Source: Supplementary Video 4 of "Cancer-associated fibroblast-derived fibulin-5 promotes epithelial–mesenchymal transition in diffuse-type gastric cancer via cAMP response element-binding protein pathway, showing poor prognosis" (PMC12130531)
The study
The authors culture human diffuse-type gastric cancer cell lines alone or with fibroblasts isolated from patients' tumours (CAFs) or paired normal gastric tissue (NAFs), and test whether the fibroblasts, and the extracellular matrix protein FBLN5 in them, affect cancer cell behaviour.

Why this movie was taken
It is one of five conditions: MKN-45 alone, with NAFs, with CAFs, with siControl-treated CAFs (this movie, the control for siRNA treatment) and with siFBLN5-treated CAFs. The MKN-45 cells stably express GFP; the supplement says migratory cells were visualised by green fluorescence. The frames show one grey transmitted-light-type field with multicoloured cell overlays and lines, apparently software tracking; the colours are not explained. Methods: Operetta CLS, 20x objective, digital phase contrast, every 30 min for 96 h, cells seeded at 5:1. The file has 31 frames, so its real frame interval is uncertain. No clock or scale bar.

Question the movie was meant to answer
How do MKN-45 cells move, and how fast, when cultured with control-siRNA-treated CAFs, for comparison with the other conditions?

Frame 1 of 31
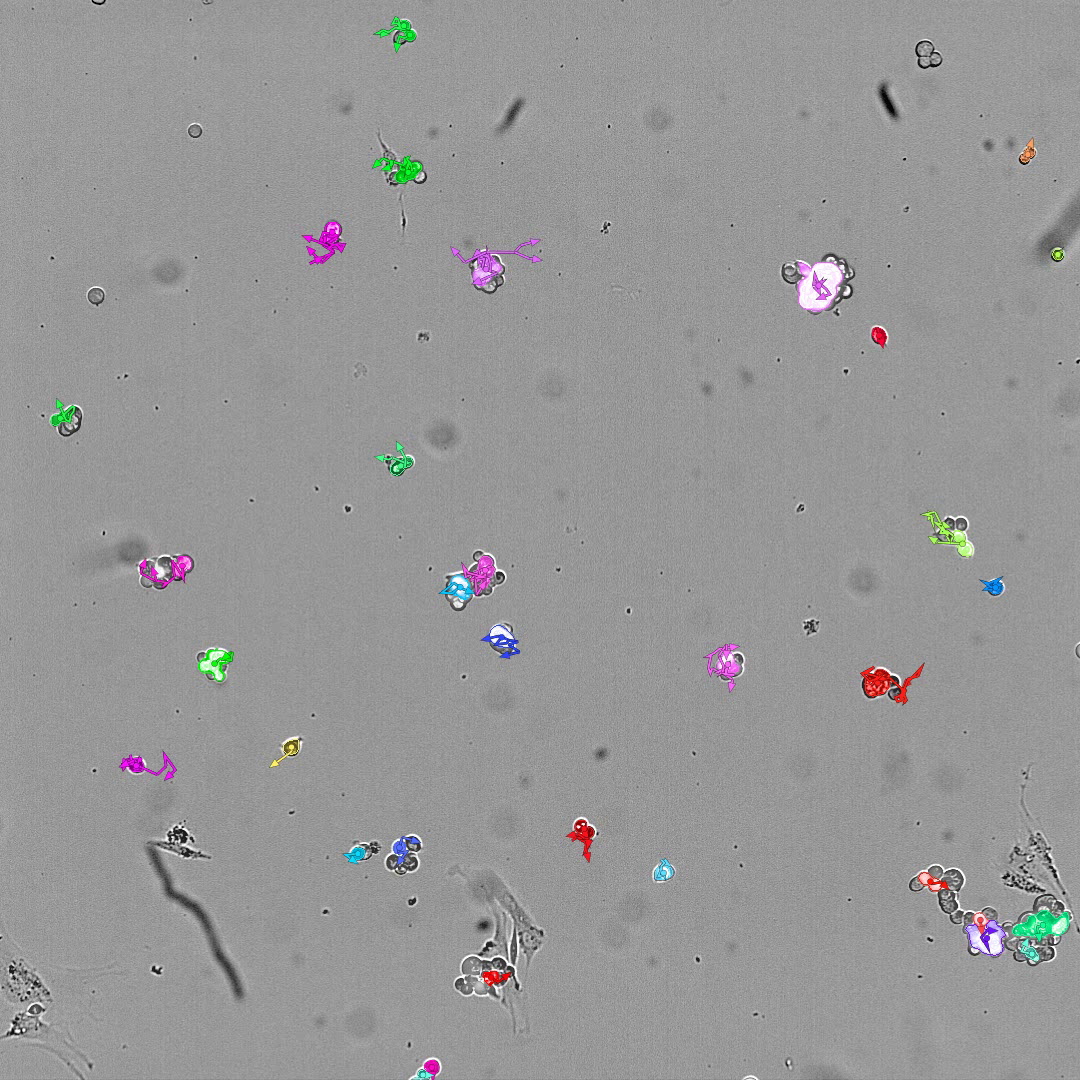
Two cell types share this dish. The MKN-45 cells are diffuse-type gastric cancer cells, seen here as small, round, bright-edged singles and grape-like clusters. The fibroblasts from patient tumours, identified here by shape, are large, flat and granular with long processes. Fibroblasts pull on the substrate through integrin adhesions, secrete growth factors and lay down matrix. That matrix can include FBLN5, a secreted protein that is needed for elastic fibres and binds integrins (PMC13067917). Because control siRNA should leave FBLN5 expression intact, this culture gives the baseline for asking whether losing it changes cancer cell movement.

The culture is sparse, with most cancer cells rounded and showing no obvious lamellipodia, so they are probably weakly attached. Many cling to one another, through adhesion after seeding, division or both. Only a few fibroblasts have spread, mainly along the lower part of the field, where cancer cell clusters sit against two groups of them. One upper cluster also sits on a fibroblast, whose thin processes stick out above and below it. Most clusters touch no visible fibroblast, so any influence there would have to come through secreted factors or matrix.

Branched, mostly short tracks are already drawn, so they probably summarise movement from other time points. Their forks could mark divisions, or clumps being split by the software. One frame cannot show speed or separate crawling from passive drift.

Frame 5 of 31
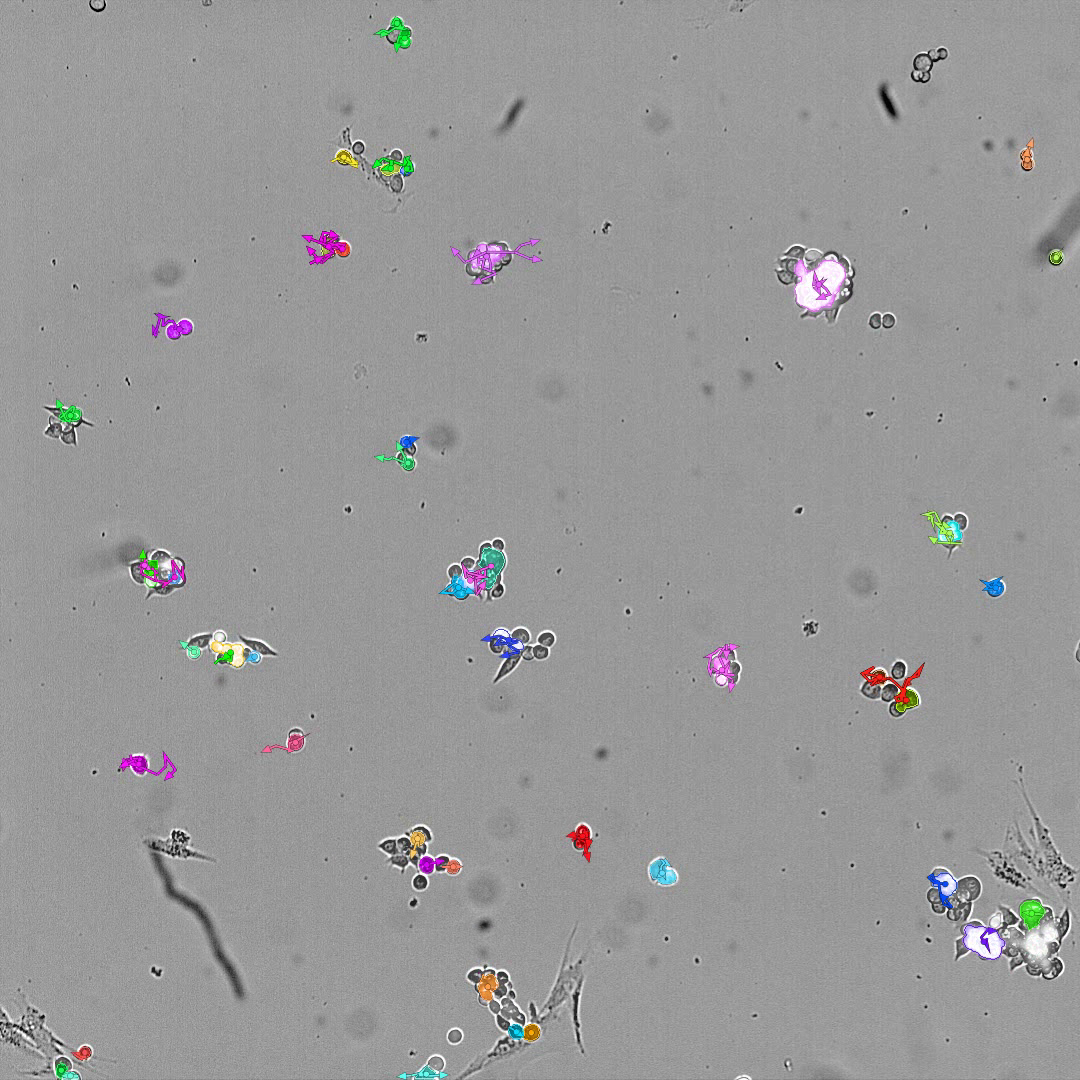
The cancer cells are starting to grip the substrate, but mainly at the edges of their clusters. Several clusters that were smooth and round now have tapered, spindle-shaped cells pointing outward, including clusters with no fibroblast visibly touching them. This probably reflects integrin adhesion and actin-driven protrusion, while cohesion between cells keeps the clusters together. Many singles stay round and nearly in place. One lone cell becomes two adjoining round cells, probably by division, and two small groups in the lower field merge, so clusters can grow in both ways.

The lower-centre fibroblasts are more mobile: they reshape and shift within single intervals. The cluster beside them stretches into a chain reaching a fibroblast's new position, so its cells may be pulled along or crawling after it.

One single moves to the tip of its pre-drawn track, supporting the idea that tracks include later positions. It then apparently receives a new track, so identity breaks could distort speeds.

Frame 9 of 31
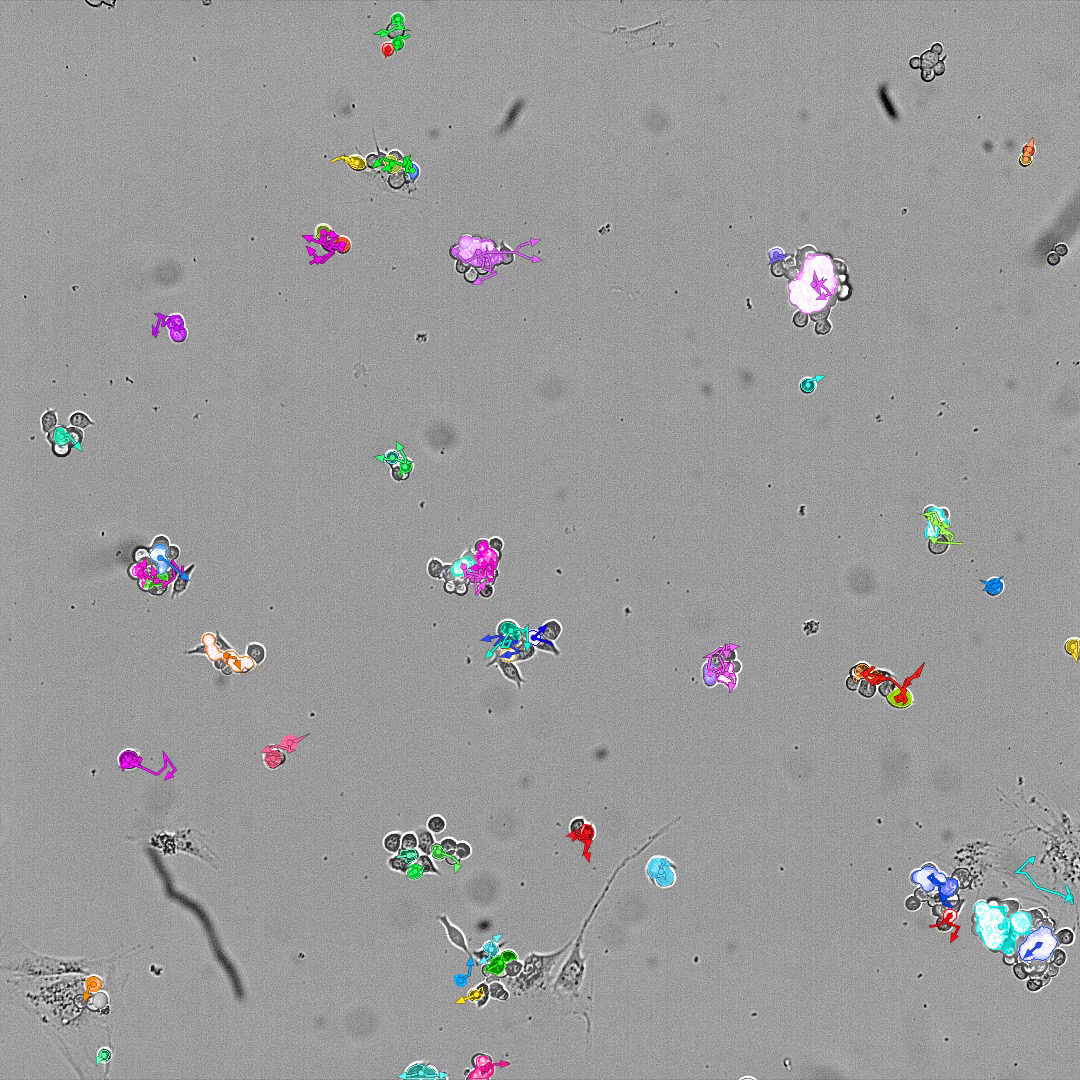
The cancer cells are probing the substrate without committing to it. Many tapered edge cells of the previous frame have rounded up, for instance around the largest cluster, while other clusters still bear pointed cells. Attachment therefore looks reversible, with protrusions probably retracting when adhesions fail to mature; this corrects my suggestion of steady gripping. Two isolated singles scarcely move. Near the right edge, one round cell becomes an adjoining pair, probably by division.

Fibroblasts do much more to the lower-centre cluster, and two of them are at work there. The chain of cancer cells first stretches further along a fibroblast, then tears as the fibroblasts shift: about five cells are left four to five cell diameters from their cluster, while the rest draw into a compact ball. Cancer cells attached to a fibroblast can thus probably be pulled out of a cluster, or crawl out along it. A slender fibroblast then draws away and lengthens into one long process, while a broad one moves against the compact cluster and stays in contact. The cluster loosens again beside it, and an elongated cell now extends from it.

Outlines inside the lower-right cluster are regrouped, so some apparent displacement there may be artificial.

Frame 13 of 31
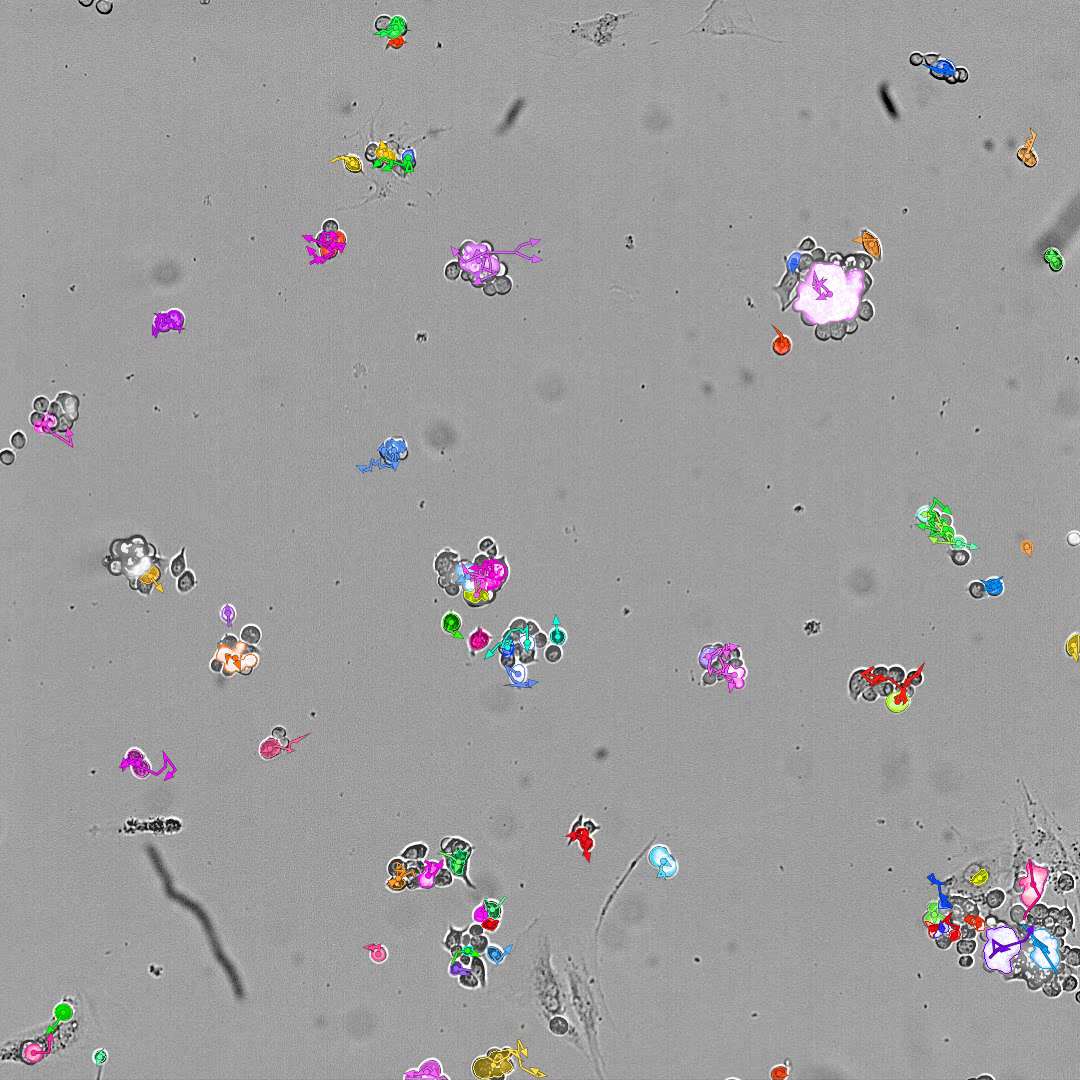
The cancer cells are now leaving cluster edges as well as probing from them. On the left, an edge cell tapers outward, and then two pointed cells stand clear of the cluster. Below them another cluster extends an elongated cell that ends up separate and rounded. More loose cells also appear around the two central clusters. Protrusive edge cells can probably pull free when traction briefly exceeds cell-cell adhesion, then round up again. Most clusters nevertheless persist, and the largest looks bigger. The pale single near the long fibroblast process becomes two-lobed, probably by division, so growth and dispersal run together.

In the lower centre, the broad fibroblast breaks contact and moves off, while most of the cluster stays behind. One cancer cell at the cluster's edge first sits on the fibroblast; a round cell is then still on it after it has left, three to four cell diameters away. This is probably the same cell being carried, so single cells may ride a fibroblast even when their cluster does not follow. The upper-left fibroblast of the lower field contracts into a compact strip, from retraction or possibly damage. Around the upper cluster the fibroblast spreads its fine processes more widely.

A lower-right fibroblast is briefly outlined like a tracked cell, so speeds may not be purely cancer-cell speeds.

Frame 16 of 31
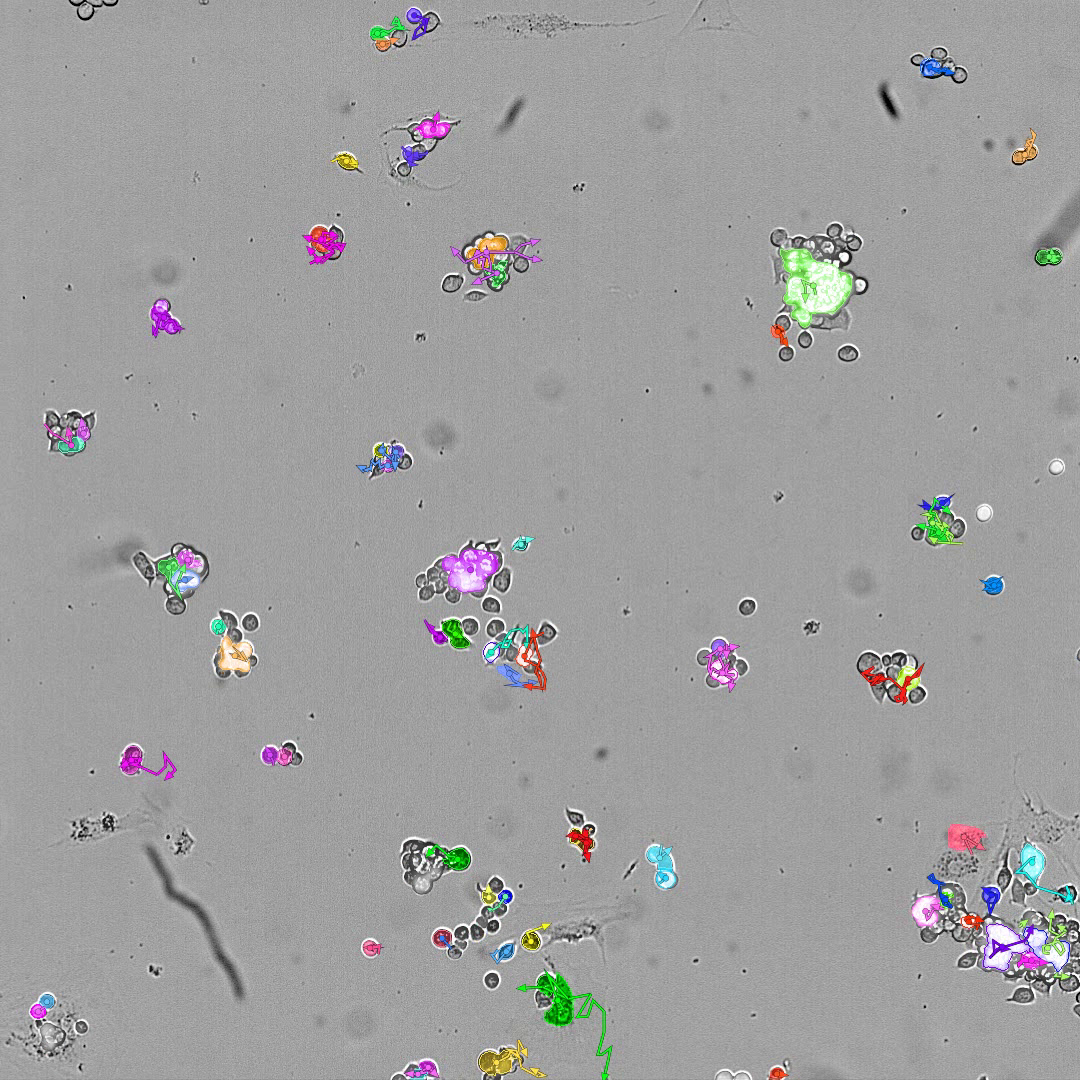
Dispersal turns out to be reversible, with cells exchanging between clusters and the open substrate. On the left, the two pointed cells I described as leaving are no longer apart: the cluster shifted toward them and they apparently rejoined, probably as renewed cell-cell contacts and traction drew the group together. Near mid-field, a small cluster extends a tapered cell, which is then missing as a round single lies nearby, probably the same cell detached. The largest cluster also has new loose cells beneath it.

The fibroblast I thought might be damaged has respread, so it was viable; a smaller granular body beside it could be a daughter cell or a fragment. The upper cluster has split into two groups on a now clearly visible fibroblast, whose remodelling may have separated them. In the lower centre, a fibroblast again nears a cluster that has loosened into a chain and singles, so contact may aid dispersal, though clusters without visible fibroblasts loosen too.

A fibroblast-like body there carries the longest track, strengthening doubts about cancer-cell-only speeds.

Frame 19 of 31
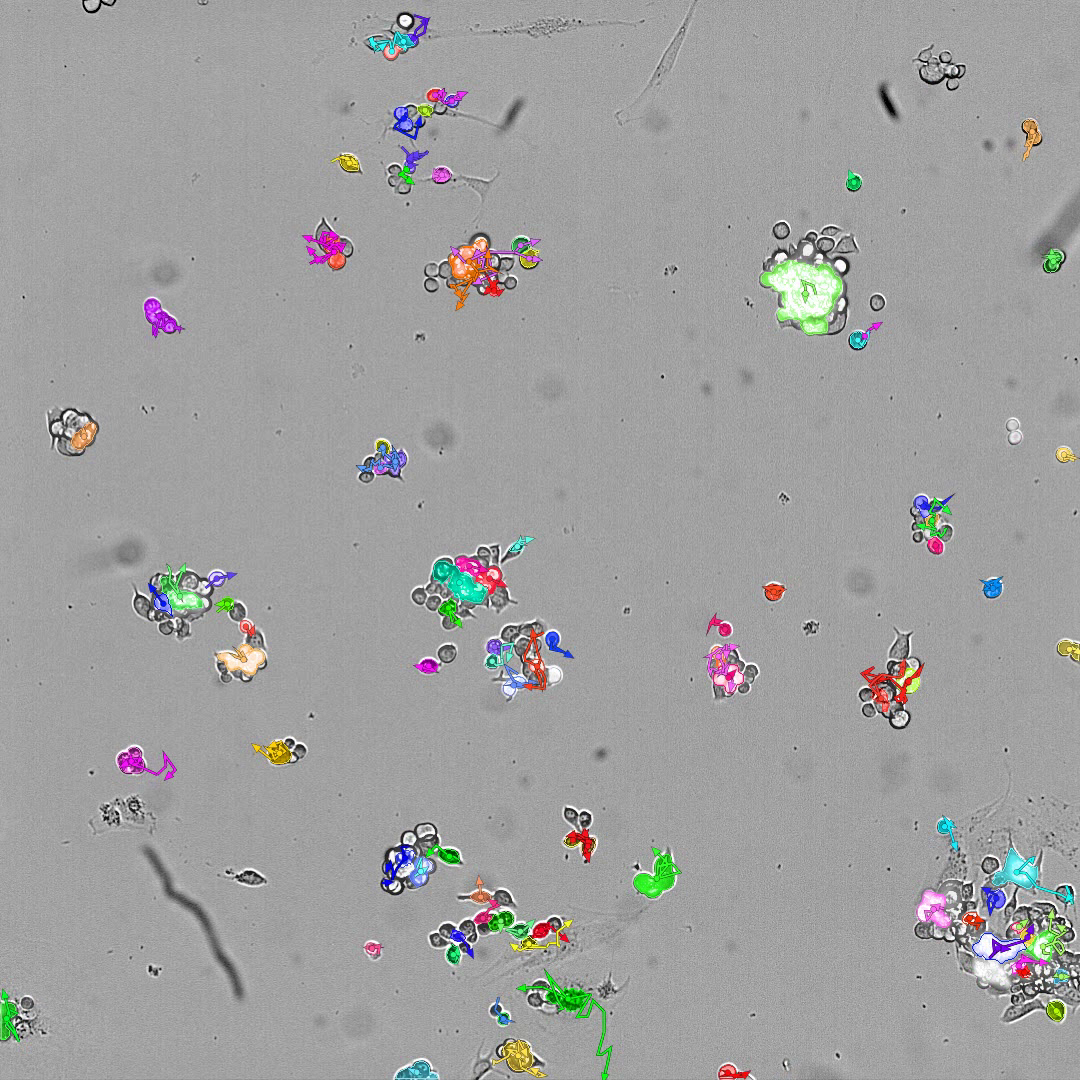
The fibroblasts are rearranging the substrate around the cancer cells, and two contact sites show it. At the upper cluster, the two cancer groups move further apart, each now beside a separate fibroblast body. The fibroblast either divided or was two overlapping cells, and its traction probably carried the groups apart. In the lower centre, a fibroblast spreads broad and thin, and the neighbouring chain, now with spindle-shaped cells, extends onto it. This adds support for contact guidance, but because both partners change it cannot show who leads.

Away from visible fibroblasts, exchange continues: loose cells bridge the two left clusters, and near mid-field a cell briefly trails a thin thread, probably a retraction fibre, before lying clear. Near the right edge, a bright round cell drifts, then becomes a pair, suggesting weak attachment and probable division.

The granular body beside the upper-left fibroblast moves away as a spindle, so it was probably a living cell, not a fragment.

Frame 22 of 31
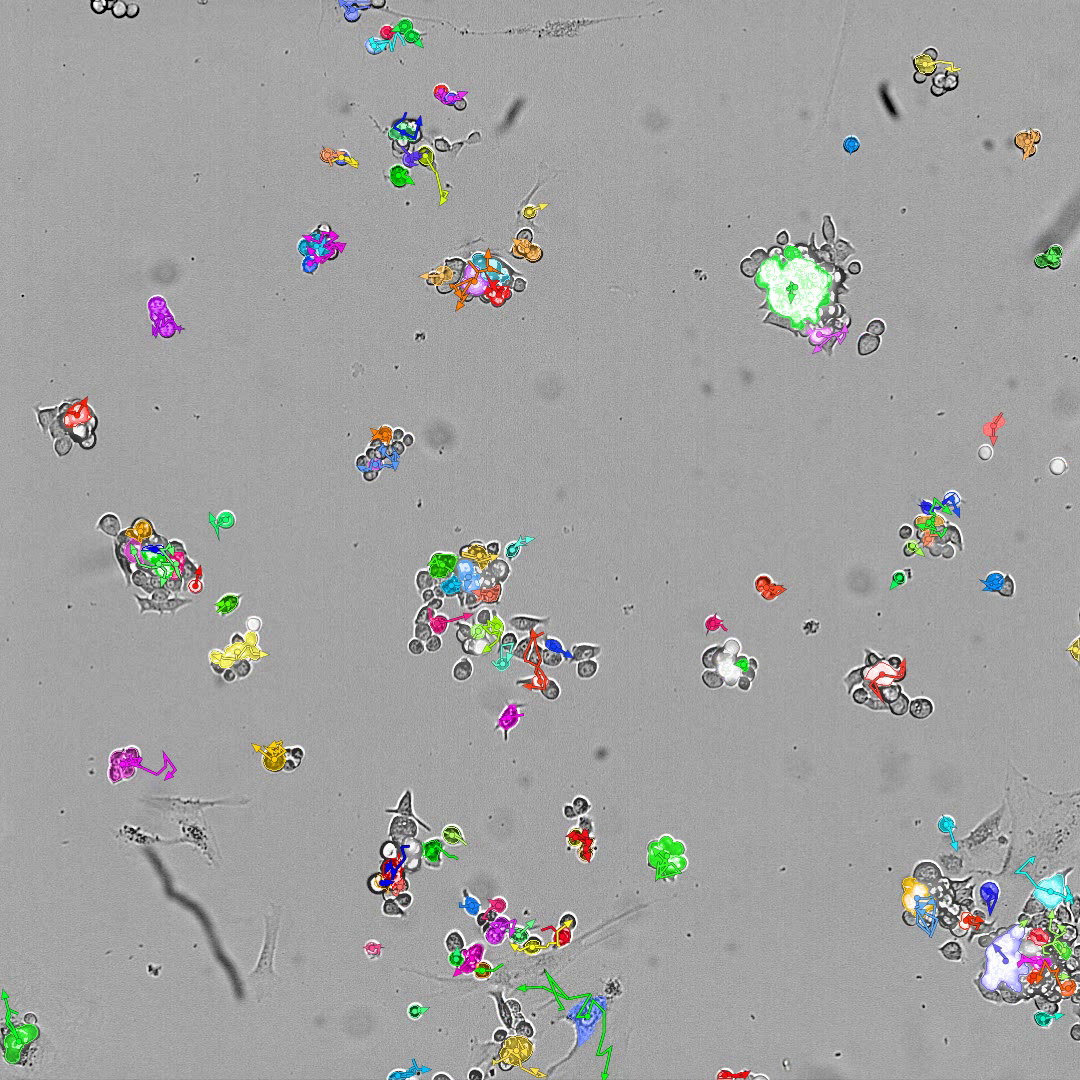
The cancer cells exchange neighbours well away from any visible fibroblast. Beside the right-hand cluster, a chain of cells briefly bridges to a nearby single, then breaks: one cell is left alone and the single gains a companion, probably handed over by the chain, although division could also explain it. Such chains form when cell-cell adhesions hold while the cells pull apart. Loose cells now link the two central clusters, and a spindle-shaped cell stands clear below them. At the lower-right cluster, an edge cell tapers, then lies rounded just outside it, again showing that elongation is temporary.

The fibroblasts spread further. The left-hand spindle becomes a flat, elongated fibroblast, strengthening the view that it was a living cell, and its neighbours extend long processes. An upper fibroblast now reaches the cluster below it, where several cancer cells lie along its edge, consistent with contact guidance.

The tracked lower-centre body now has clear fibroblast processes, so fibroblast motion probably enters the speed data.

